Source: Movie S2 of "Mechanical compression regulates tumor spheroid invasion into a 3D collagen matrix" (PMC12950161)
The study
The authors embed spheroids of human breast cells in a 3D collagen gel, press on them with a constant load in a modified Transwell device, and compare cell movement within the spheroids, spheroid shape and invasion into the gel with uncompressed controls. They use a malignant line (MDA-MB-231) and a non-tumorigenic epithelial line (MCF10A).

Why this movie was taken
It covers the MCF10A spheroids. It is bright field, with no fluorescent marker shown, focused on the middle plane of the spheroid in 3.5 mg/ml collagen, 20X objective. Two recordings are joined one after the other, named by a label at top left: control (no load) comes first and the movie ends with compressed (35 g weight on the insert, 115 µm deep well). The clock (h:min) runs from 00:00 to 15:50, one image every 10 min, and should restart at the join, probably halfway through the 192 frames. Time zero is the start of imaging, about 2 h after the gel set. No scale bar is visible; spheroids are roughly 200 µm across.

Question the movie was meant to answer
Does constant compression affect the outline of MCF10A spheroids, or whether cells leave them and enter the collagen, over about 16 h?

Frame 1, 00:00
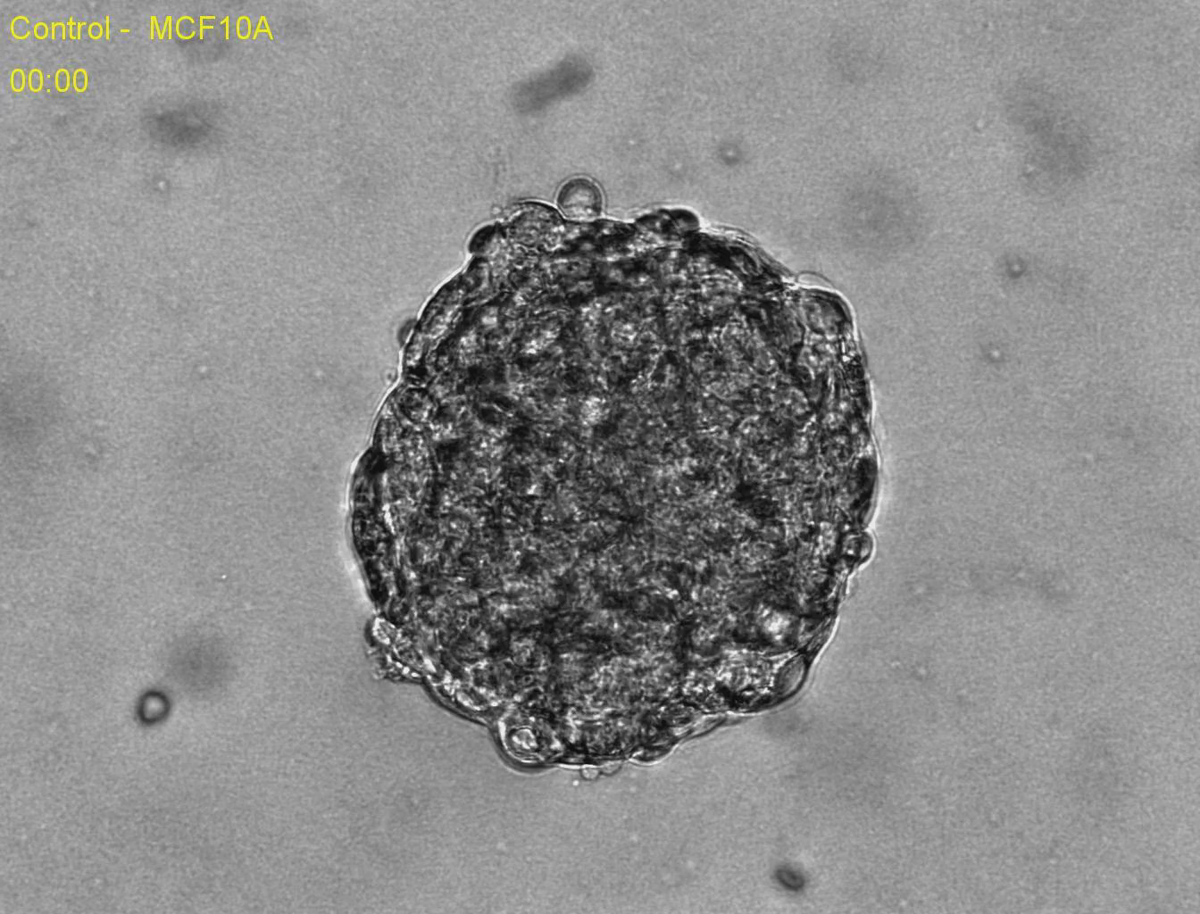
The MCF10A spheroid is a cohesive ball of non-tumorigenic breast epithelial cells. In other work these cells bind one another through E-cadherin junctions coupled to contractile actomyosin, grip matrix through integrins, and can build basement membrane. Adhesion and tension at the surface tend to keep such a cluster round, while a cell entering collagen must loosen its neighbour contacts, pull on fibres, and squeeze through or digest the mesh. Compression could tip this balance by deforming cells, densifying the gel or altering contractility; this unloaded control shows what the spheroid does without it.

About 2 h after gelation, the spheroid is compact and non-invasive: its outline is closed and gently scalloped, with no strands or spindle-shaped cells reaching into the collagen, whose fibres are not resolved here. Many rim cells lie stretched along the surface, suggesting strong cohesion, around a core too thick and scattering to show individual cells. A few rounded bodies sit on the edge. The largest is about cell-sized and probably a loosely attached, dividing or dying cell; the smaller ones could be blebs or debris. They lack protrusions, so I would not count them as invasion. A single frame cannot show whether cells inside are moving.

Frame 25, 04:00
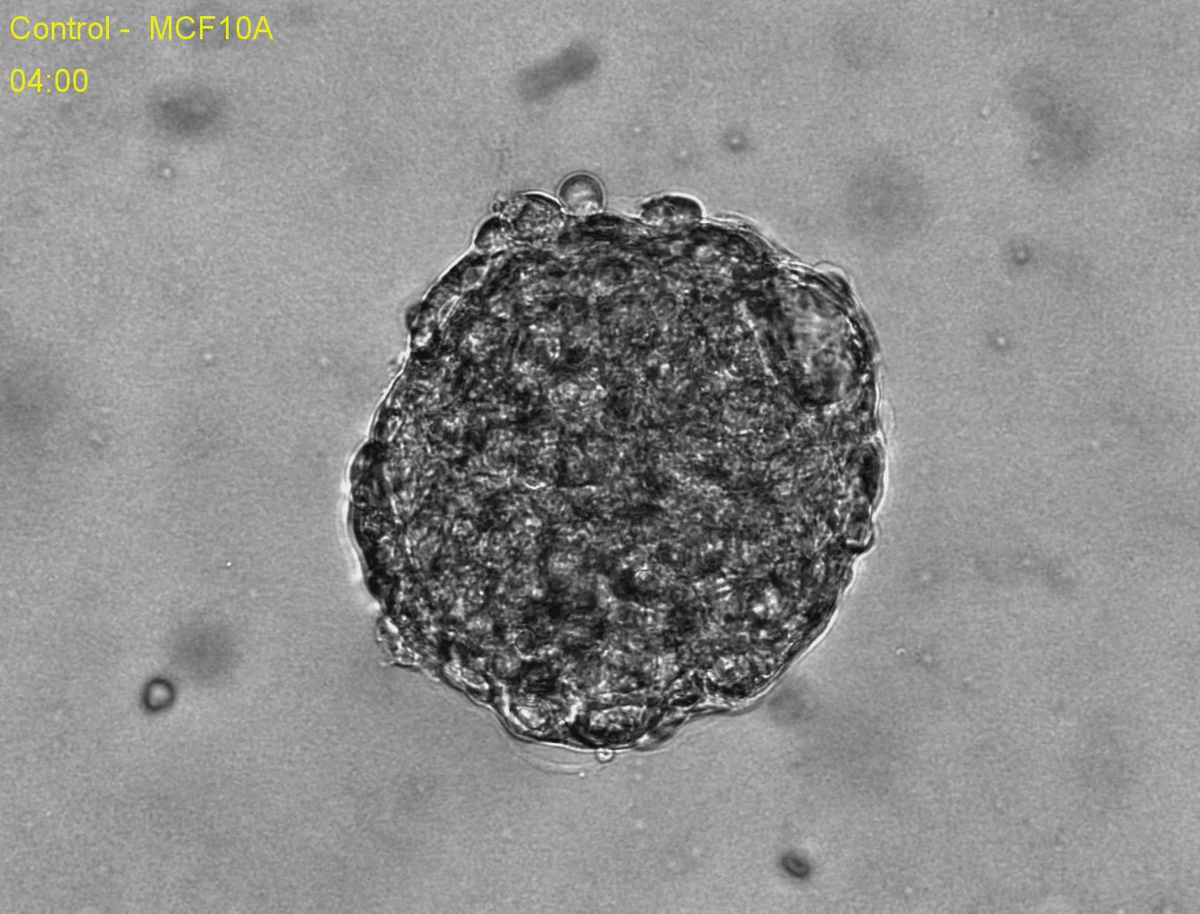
The unloaded spheroid is remodelling from within while staying sealed off from the collagen. The lower bulges sink into a smoother margin, mostly in the first two hours, and the long axis shortens by about 2%, a mild rounding that fits cohesion and cortical tension. Where the lower pole recedes, a faint thin layer stays behind, up to about 9 µm outside the cells by 04:00. It may be secreted matrix or the collagen edge; in other work MCF10A cells deposit basement membrane from the first day of 3D culture (PMC4684506). At the opposite end rounded cells still bulge from the rim, but none extends a protrusion into the gel.

A smooth, translucent oval appears just beneath the rim, faint by 01:20 and then growing and sharpening. At roughly 30 by 45 µm it exceeds a typical MCF10A cell, so it is probably a fluid-filled cavity, perhaps formed by ion and water transport into a sealed space between cells; a swollen, vacuolated cell is possible. In other work MCF10A lumens take days to weeks to form.

The large rounded body has persisted for 4 h without splitting, making mitosis unlikely. The core's texture keeps reshuffling, suggesting cell movement, although cells cannot be tracked there.

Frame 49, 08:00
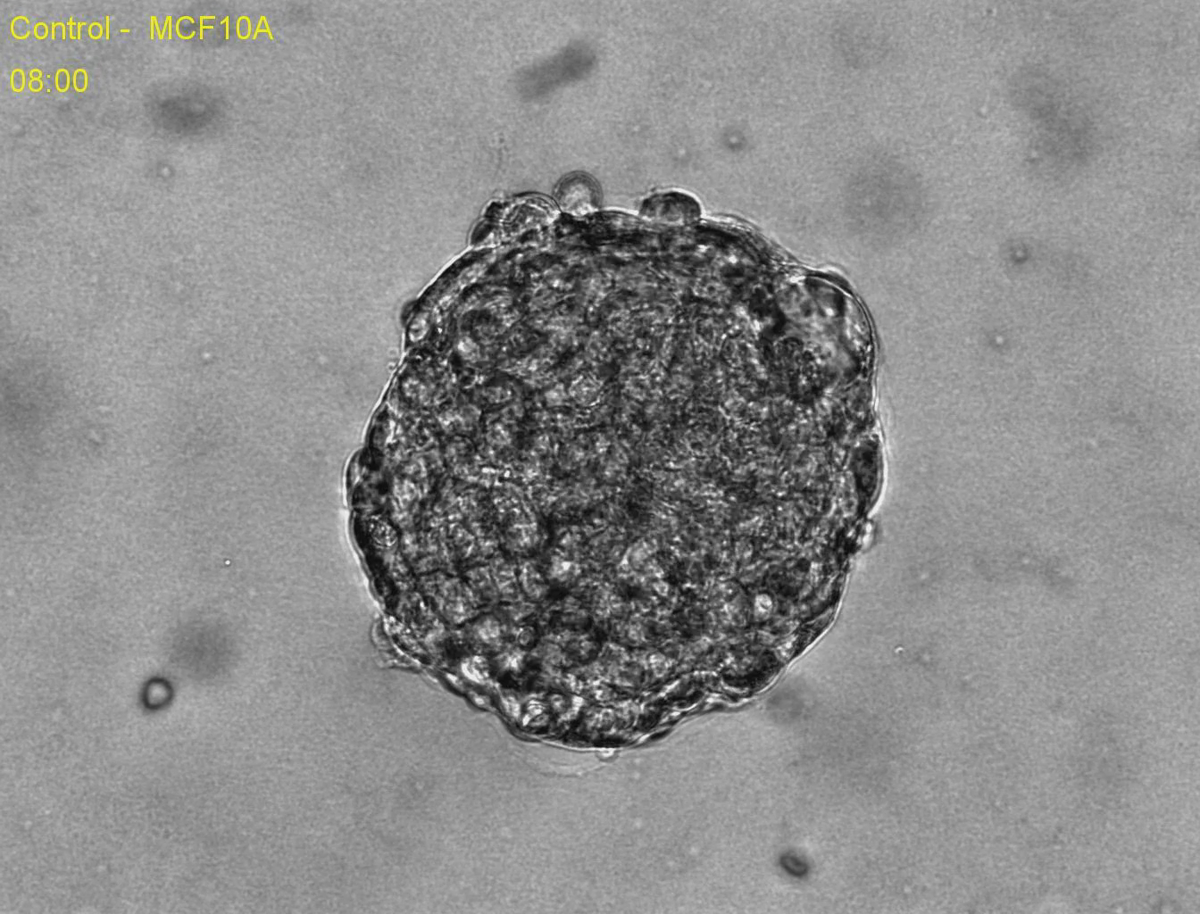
The unloaded spheroid now holds its shape while its interior keeps rearranging. The mild rounding seen earlier has stalled: the outline and diameter are almost unchanged over these 4 h, and no cell or strand enters the collagen. The bumps at the upper end persist without protruding, so adhesion and surface tension probably balance cell movement within. The thin layer left outside the lower pole also keeps its place, so the cells there neither spread back onto it nor cross it.

The translucent pocket beneath the rim has stopped expanding. From about 06:00 its inner and lower borders become ragged, and by 08:00 dark, granular material, probably neighbouring cells, occupies its lower end while a rounded bulge caps its outer side. This weakens my earlier idea of a sealed, growing cavity; fluid may be leaking out or cells moving in, although the pocket could also be shifting out of the focal plane.

Rounded, cell-sized outlines become easier to see in parts of the core, through rearrangement or a small focus change. Near the lower flank, a pale ring-like body that has been present since the first hours becomes a sharp, bright sphere by 06:00, possibly a vacuole or an apoptotic remnant.

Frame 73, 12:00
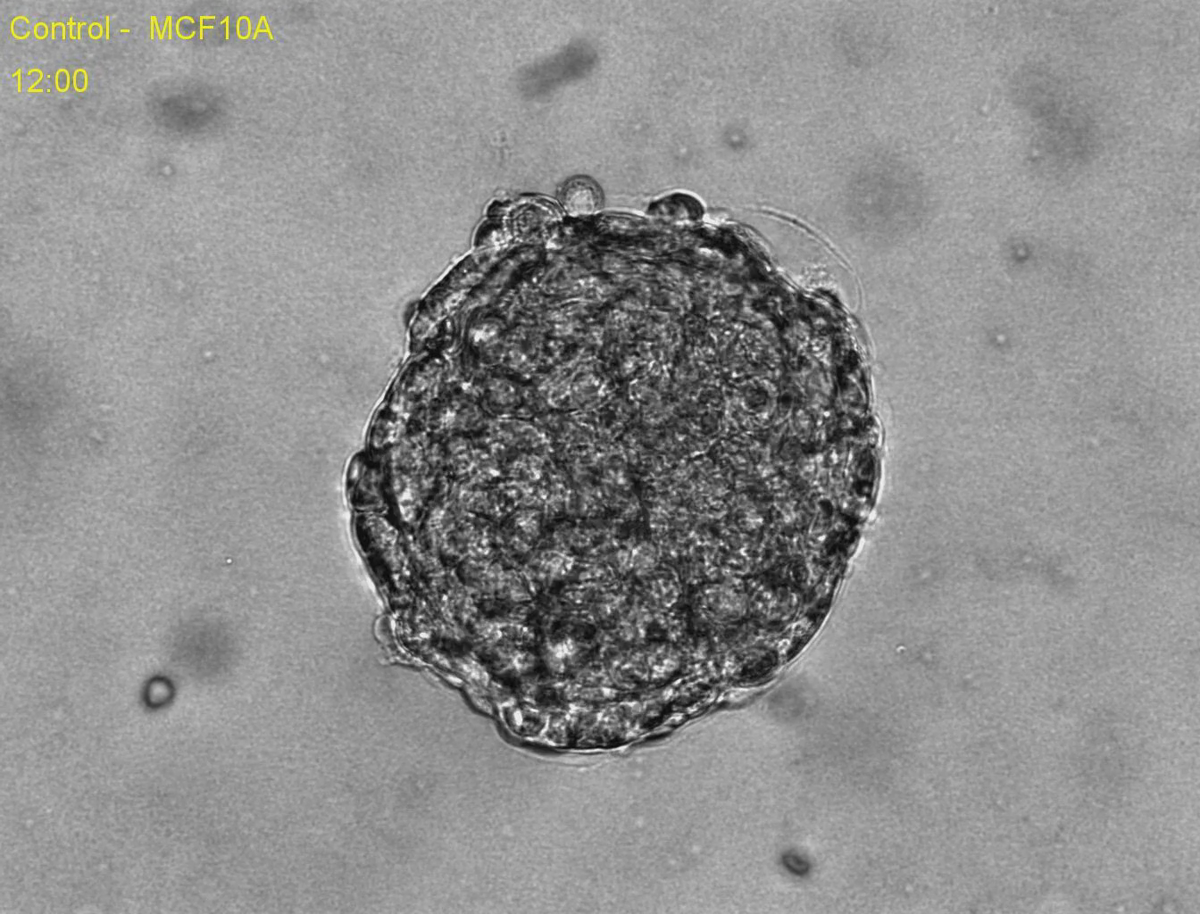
The unloaded spheroid abruptly loses its translucent pocket, most likely by emptying a fluid-filled cavity outward. At 09:30 the pocket still bulges, although a thin layer has just lifted from the rim above it; by 09:40 the pocket is gone, dark cells have closed over the site, and the rim has sunk inward by roughly 7-10 µm. Loss and retraction within one 10-min interval fit a rupture, with cortical tension drawing the cells together. The inward movement argues against a mere focus shift, and the speed against slow filling by cells.

In the same step a thin arc appears about 8-9 µm outside the old rim position, with a clear gap beneath it. The arc therefore cannot be the undisturbed collagen wall the bulge had pressed against. More likely the escaping fluid lifted a thin matrix or membrane layer off the cells as a blister, although a gel edge pushed outward is possible. The arc then holds its position through 12:00, and some granular material, probably debris, gathers beneath it. At the lower pole, the layer that stood off the cells comes closer to the rim after 08:20.

Elsewhere, the stretched rim cells stay cohesive, the core keeps reshuffling, and no cell enters the collagen. This outline change therefore arose without compression.

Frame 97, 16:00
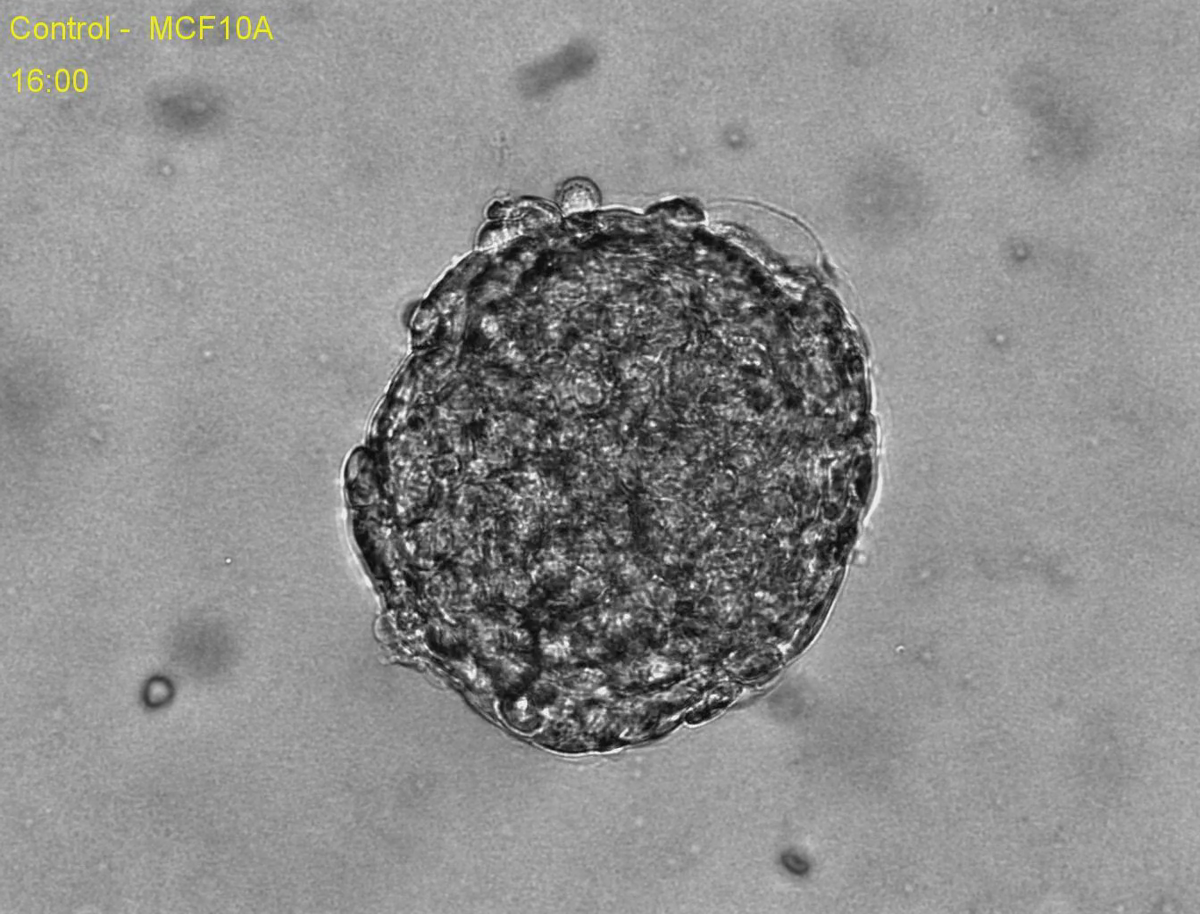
The unloaded spheroid spends its last hours reclaiming the blister at its edge rather than invading the gel. From about 12:40 the retracted rim sends fine, spiky projections into the gap; by about 13:10 some thin lines span it and appear to touch the arc, and they are still present at 14:30. They are probably filopodia-like protrusions from cells exploring the space, though debris strands are possible. Cells also spread outward along the upper part of the rim, moving the margin back by about 5 µm after 13:00.

The arc holds until about 14:40. Then its lower end draws back and meets the rim by about 15:10, enclosing a smaller blister with cells beneath the part that has closed. The retraction begins where the projections had spanned the gap, so the cells probably pull the layer in through them; fluid loss from the blister could produce the same movement. A layer that can be lifted and pulled back behaves like a thin, compliant matrix or membrane sheet.

Some bumps at the upper end flatten slightly, consistent with cohesion drawing them in. The core keeps reshuffling, yet overall size barely changes. After 16 h without load, no cell has visibly entered the collagen beyond the arc, giving a baseline for the compressed spheroid.

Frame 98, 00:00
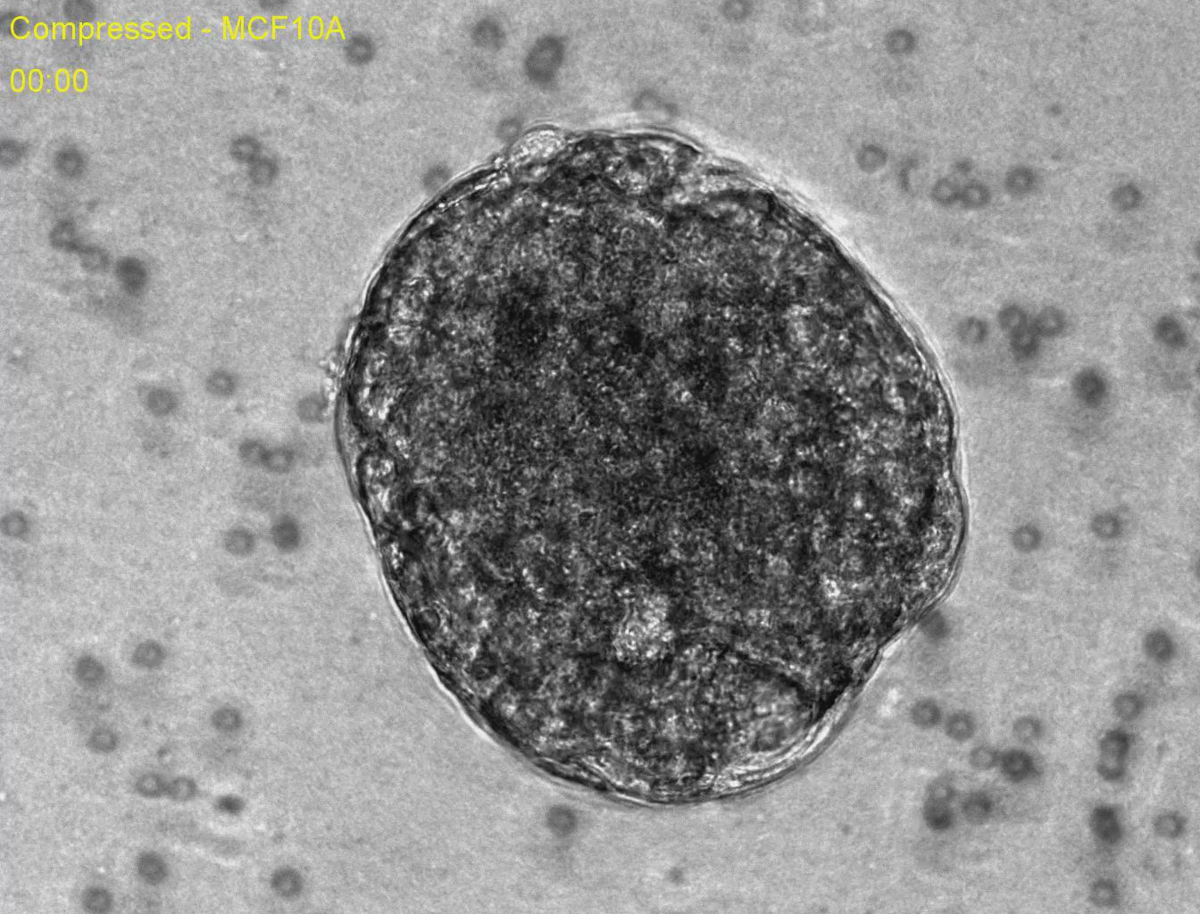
The MCF10A spheroid here is a different one, now under load, so the differences from the control's last frame are not changes over time. It begins cohesive and non-invasive: rim cells lie flattened along a smooth, closed margin, and no strand or spindle-shaped cell enters the collagen. It has fewer rounded bumps than the control, perhaps because pressure flattens surface cells, though spheroids vary.

Its midplane profile is about 20% wider than the control's. Squeezing a deformable cluster vertically should spread it sideways, but without a pre-load image a larger starting size is equally possible. Its dark core cannot decide this, since a flattened cluster would shorten the light path.

A shallow notch in the lower flank and a dark crease nearby may mark a buckled surface or a boundary between cell groups. The scattered, blurred rings around it are probably membrane pores of the insert, consistent with the load being in place, and not cells in the gel.

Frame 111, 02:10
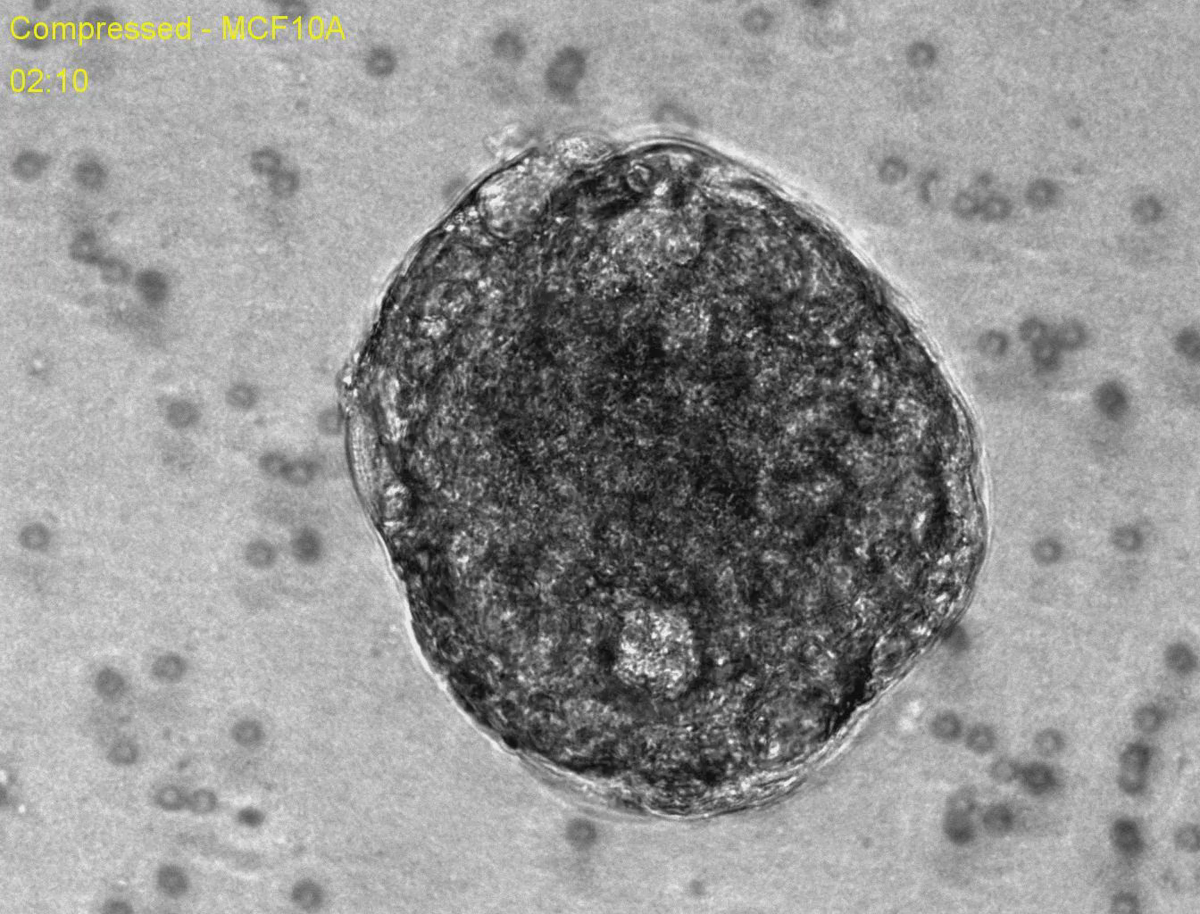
The loaded MCF10A spheroid is reorganising inside while its surface stays sealed. The granular, translucent patch in the lower core grows into a rounded, sharply bounded area, about 25-30 µm across and ringed by darker cells. A second patch develops beneath the upper pole from about 01:00, and a clear oval swells under the neighbouring rim from about 01:30. These are probably fluid-filled spaces opening between cells, with the grainy ones perhaps holding dying cells or debris, though swollen cells or local thinning are possible. The control formed a similar pocket, so load is not required.

Along one flank, a thin surface layer separates from the darker cells by a pale gap, resembling the control's arc but without a visible collapse beforehand. The crease near the notch fades within an hour, favouring a transient boundary between cell groups over a fixed fold.

The spheroid's width and projected area change by only about 1%, so it shows no measurable spreading after imaging begins. Spheroid and pores slide together by roughly 8 µm, mostly in the first hour, when the core's appearance also changes fastest; settling through the focal plane could explain part of the early internal change. Granular material sits outside the upper rim, probably blebs or debris, but no cell invades.

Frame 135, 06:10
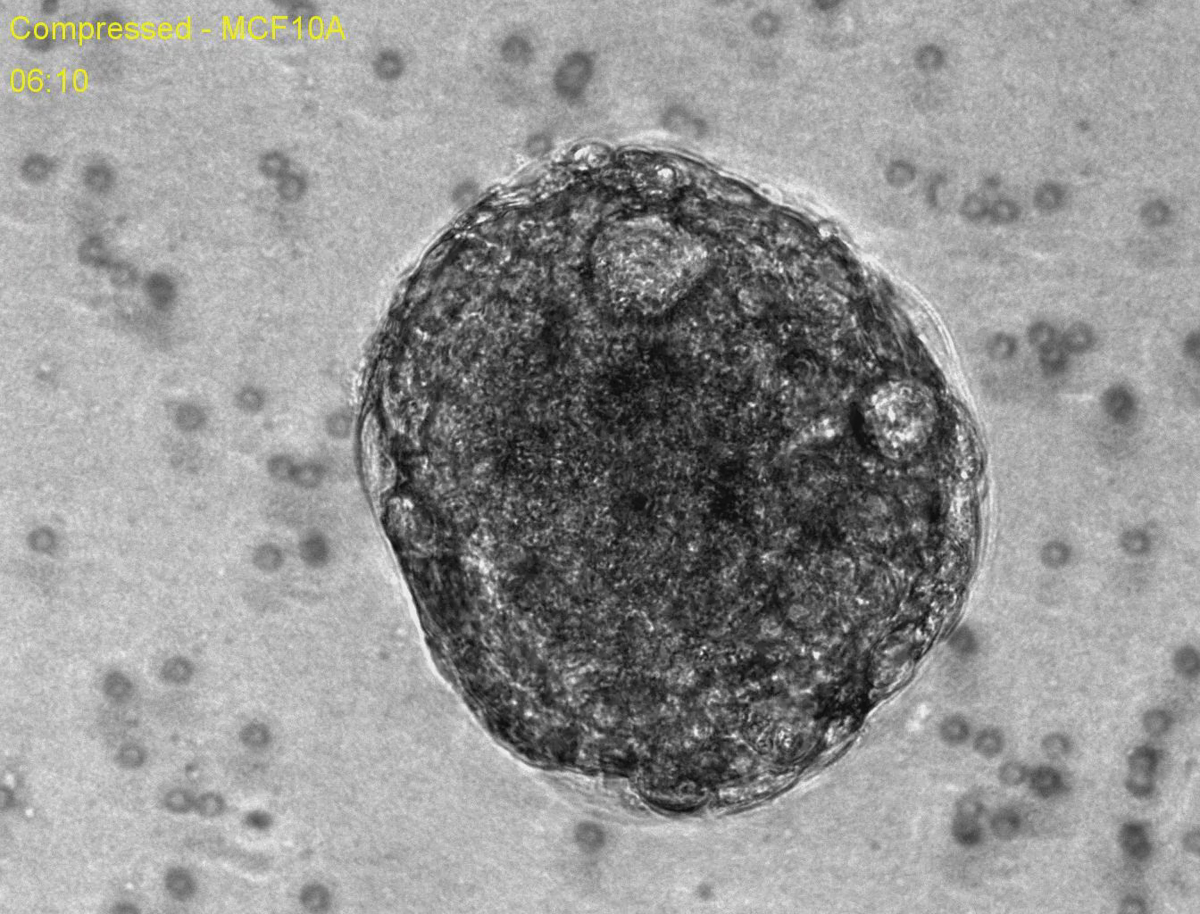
The loaded MCF10A spheroid keeps opening and closing internal spaces while its surface stays sealed. The clear oval near the upper pole balloons until 03:40, shows a new boundary cutting across it at 03:50, and has collapsed by 04:00. A pale space remains under a thin outer layer and slowly flattens as cells close over the site. Long swelling, loss within about 20 min and a thin layer left outside the cells repeat the control's sequence, so a fluid-filled pocket leaking and being pulled shut by cortical tension is again likely, and load is not required.

The lower-core patch starts shrinking about 10 min later and is gone by about 05:00, perhaps filled by neighbouring cells, though it may have left the focal plane. Meanwhile the patch beneath the upper pole enlarges to roughly 35-40 µm with a sharp border. A new grainy one, visible near the opposite flank by 03:30, rounds up to about 25 µm, and a thin layer lifts from the rim above it. By about 03:00 a small oval, about 20 µm across, is also visible beside the lower-flank notch. The granular contents could be dying cells or debris.

The spheroid has not widened further, so sustained load is not visibly spreading it, and no cell enters the collagen.

